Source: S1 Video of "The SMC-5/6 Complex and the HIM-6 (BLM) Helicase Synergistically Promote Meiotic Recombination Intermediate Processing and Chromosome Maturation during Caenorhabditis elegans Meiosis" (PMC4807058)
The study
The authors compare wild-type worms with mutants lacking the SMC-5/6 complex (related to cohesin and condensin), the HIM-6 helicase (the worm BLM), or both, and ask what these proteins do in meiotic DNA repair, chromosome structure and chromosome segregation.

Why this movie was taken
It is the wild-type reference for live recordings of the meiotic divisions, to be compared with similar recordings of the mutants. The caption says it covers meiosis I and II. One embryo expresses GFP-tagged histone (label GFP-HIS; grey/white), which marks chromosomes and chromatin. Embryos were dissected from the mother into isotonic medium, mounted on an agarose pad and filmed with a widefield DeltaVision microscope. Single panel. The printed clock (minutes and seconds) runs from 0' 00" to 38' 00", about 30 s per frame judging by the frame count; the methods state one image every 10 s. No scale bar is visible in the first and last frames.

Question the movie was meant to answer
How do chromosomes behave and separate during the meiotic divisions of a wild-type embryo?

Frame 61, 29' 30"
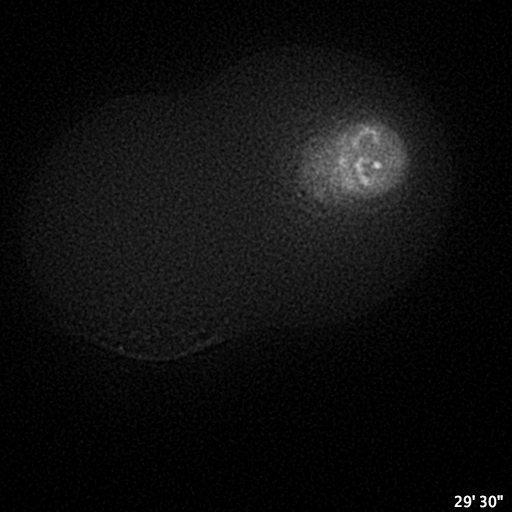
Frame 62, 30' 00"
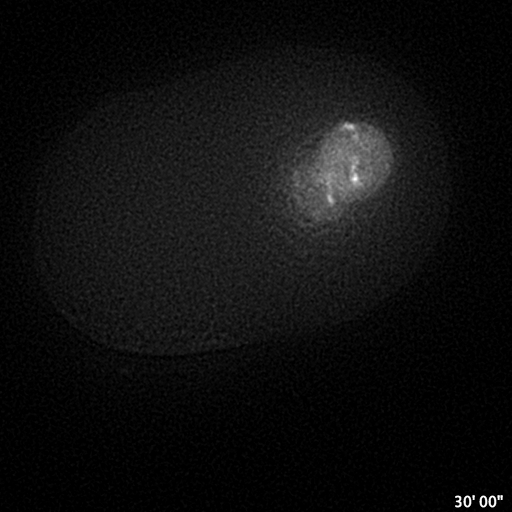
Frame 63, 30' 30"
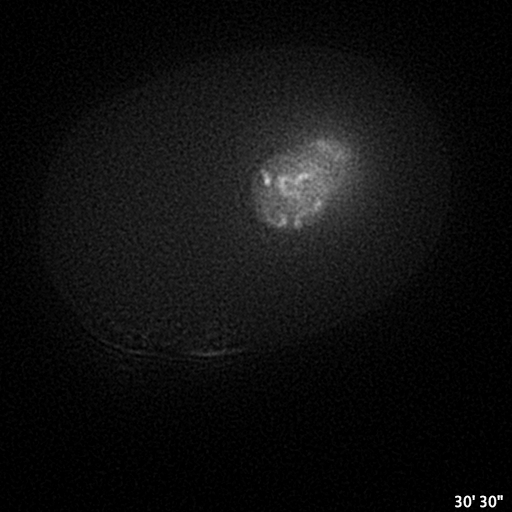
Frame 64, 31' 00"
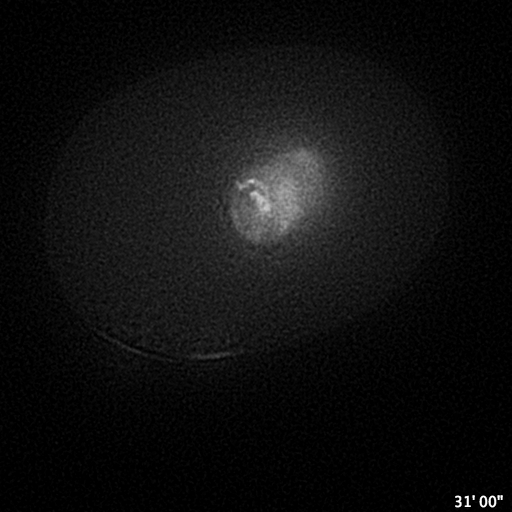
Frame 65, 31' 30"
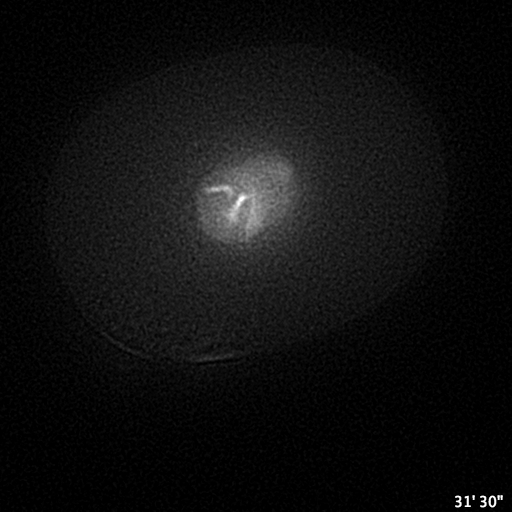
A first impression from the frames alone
Spindle alignment appears to finish during metaphase after a back-and-forth swing of the pronuclei. Seen: the line joining the pronuclei swings by about 30 degrees onto the egg's long axis and back between 28'30" and 30'00", then barely turns while the pair centres. The first plate forms oblique at 33'30" and turns by roughly 45-50 degrees until it splits almost across the long axis at 35'00". Established: rotation of the centrosome-pronuclear complex usually precedes spindle assembly. Inference: centration and rotation may be separable, with cortical pulling completing alignment late as a correction. Compression or altered egg shape after dissection is an alternative cause.

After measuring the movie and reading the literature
First mitotic spindle straightens late in one embryo
In one wild-type worm embryo (1 of 4 embryos, the other three being mutants) the first chromosome plate formed about 50 degrees off its proper orientation and turned into place in the 90 seconds before the chromosomes separated, a late recovery already described in dynactin-mutant worms and in a sister species.

What cannot be tested comes first: no centrosome label, no depth series, no second wild-type embryo and no perturbation. The cause is therefore inferred.

In the worm zygote the joined pronuclei and their two centrosomes move to the middle and turn by 90 degrees, so the first spindle normally forms along the egg's long axis (established; restated). The first reader saw a plate that formed oblique and turned late.

The plate turn is real in this embryo. Against a fixed egg axis, the plate deviates from its proper orientation by 53, 36 and 17 degrees at 33'30", 34'00" and 34'30", with a spread of only 1-2 degrees over nine settings. The separating sets at 35'30" are about 4 degrees off. The plate stays thin and nearly constant in length, so this is not a sheet tipping in depth. Chromosomes are still gathering at 33'00", so the earliest angle is soft. The recovery runs from prometaphase to the end of metaphase.

The back-and-forth swing of the pronuclei is not secure. A two-disc fit reproduces it (48 to 18 to 42 degrees), but one pronucleus is strongly out of focus and the apparent separation shrinks, as a tilt or focal change would produce. The near-constant angle during centration is confirmed (38-44 degrees).

The large turn is absent in 3 of 3 other embryos, all mutants: 1.5 minutes before the split their plates are within 12 degrees. Two of the three do turn by 11-16 degrees in the last 30 seconds, so a small final adjustment looks common and only the size is unusual here.

Two results weaken wider readings. The embryo overshoots to 44.5% of egg length and turns while moving back, which suggested a link; but the double mutant overshoots too and is not strongly tilted. All four embryos make a similar posterior shift, so coincidence with that shift is weak evidence for pulling as a special correction. The embryo is the roundest; mounting or tilt may contribute, although him-6, nearly as round, aligned early.

The source paper's passages on these recordings and Fig 4 treat only meiosis. The nearest known result is PMC5552355: dynactin mutants fail to rotate and recover in prometaphase, one of them with no significant centration defect, so separability is not new. C. inopinata normally starts its spindle at 54 degrees, against 9 in C. elegans, and aligns by the end of metaphase.

Verdict: late plate alignment is shown in 1 wild-type embryo, the swing is not shown, and a pulling correction is inferred. It is a single new case of a known kind.

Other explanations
1. Depth or focus effect. About 10% for the plate turn: thin plate, near-constant length and fixed outline argue against it. About 60% for the early pronuclear swing: one pronucleus is strongly defocused.
2. Plate still assembling, so early angles reflect congression rather than spindle direction. About 15% as the main cause. It applies to 33'00" and partly to the ragged plate at 33'30"; it does not explain 143 to 124 deg between compact plates.
3. Mounting pressure, egg shape or egg tilt delayed normal rotation. About 35% as a contributor, not exclusive of the main reading. This embryo is the roundest in outline (1.30), but him-6 at 1.35 aligned early (1 counter-case), and the projected area is not larger (about 95,000 px against 97,000-104,000; pixel scale not given). Vaseline patches were used to reduce coverslip pressure. Pressure cannot be tested here.
4. Whole embryo turning or stage drift: under 5%; the outline axis is constant to about 1-2 deg.
5. Frame or display artefact: under 2%; clock steps are regular and motion is continuous.

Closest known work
Nearest: PMC5552355 (opened). C. elegans dynactin p150 mutants have defective rotation of the nucleus-centrosome complex, yet 'spindle orientation recovered during prometaphase' and was largely aligned at anaphase onset. gpr-1/2 RNAi also affects rotation. One mutant lost rotation without a significant centration defect, so separability is already known. Same: late recovery before anaphase. Left as new: only that one wild-type embryo does it, seen by histone alone.
PMC13712525 (opened): wild-type C. elegans initial spindle angle 9.1 +/- 6.2 deg at 52.1 +/- 1.5% of length; C. inopinata 54.3 +/- 25.4 deg at 42.1 +/- 5.2%, aligned by the end of metaphase. This embryo's 53 deg and 44.5% resemble the sister species. Differs: species; the definition of first spindle is not identical.
PMC11194556 (opened): late alignment in the compressed AB cell, by myosin, in anaphase. Different cell and time.
PMC5794175 (passages): overshoot of nuclei measured across nematode species.
PMC13340844 (passages): normal alignment in prophase; misorientation in zyg-8 mutants.
Coffman 2016 is seen only as a citation in PMC5552355; not opened.

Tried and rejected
Overshoot linked to under-rotation: rejected after a check. Two of four embryos pass clearly anterior of centre (wild type 44.6%, double mutant 44.9-46.7%; smc-5 reaches 49%, him-6 stays at 51%), and only the wild type is strongly tilted. The double-mutant minimum is measured on chromosomes still in pieces.
'Other embryos show no late turn': narrowed; him-6 and the double mutant turn 11-16 deg in the last 30 s.
Bright-chromatin moments for the pronuclear pair: rejected, condensed chromosomes dominate; replaced by a two-disc fit, whose radii and brightnesses are poorly constrained when one disc is defocused, so the swing is not claimed.
Frames 65-67: plate angle varies by 30-100 deg with settings; not used. Frame 72 mixes two sets (38 deg spread); not used. For smc-5 at 2.0 min before the split the angle is also unstable (39 deg spread).
A continuous 110-degree turn from the pair axis at 31'30" was considered and rejected, since the angle is ill-defined across nuclear breakdown.
Searches for wild-type variability in rotation timing found no direct report; Coffman 2016 did not come up.

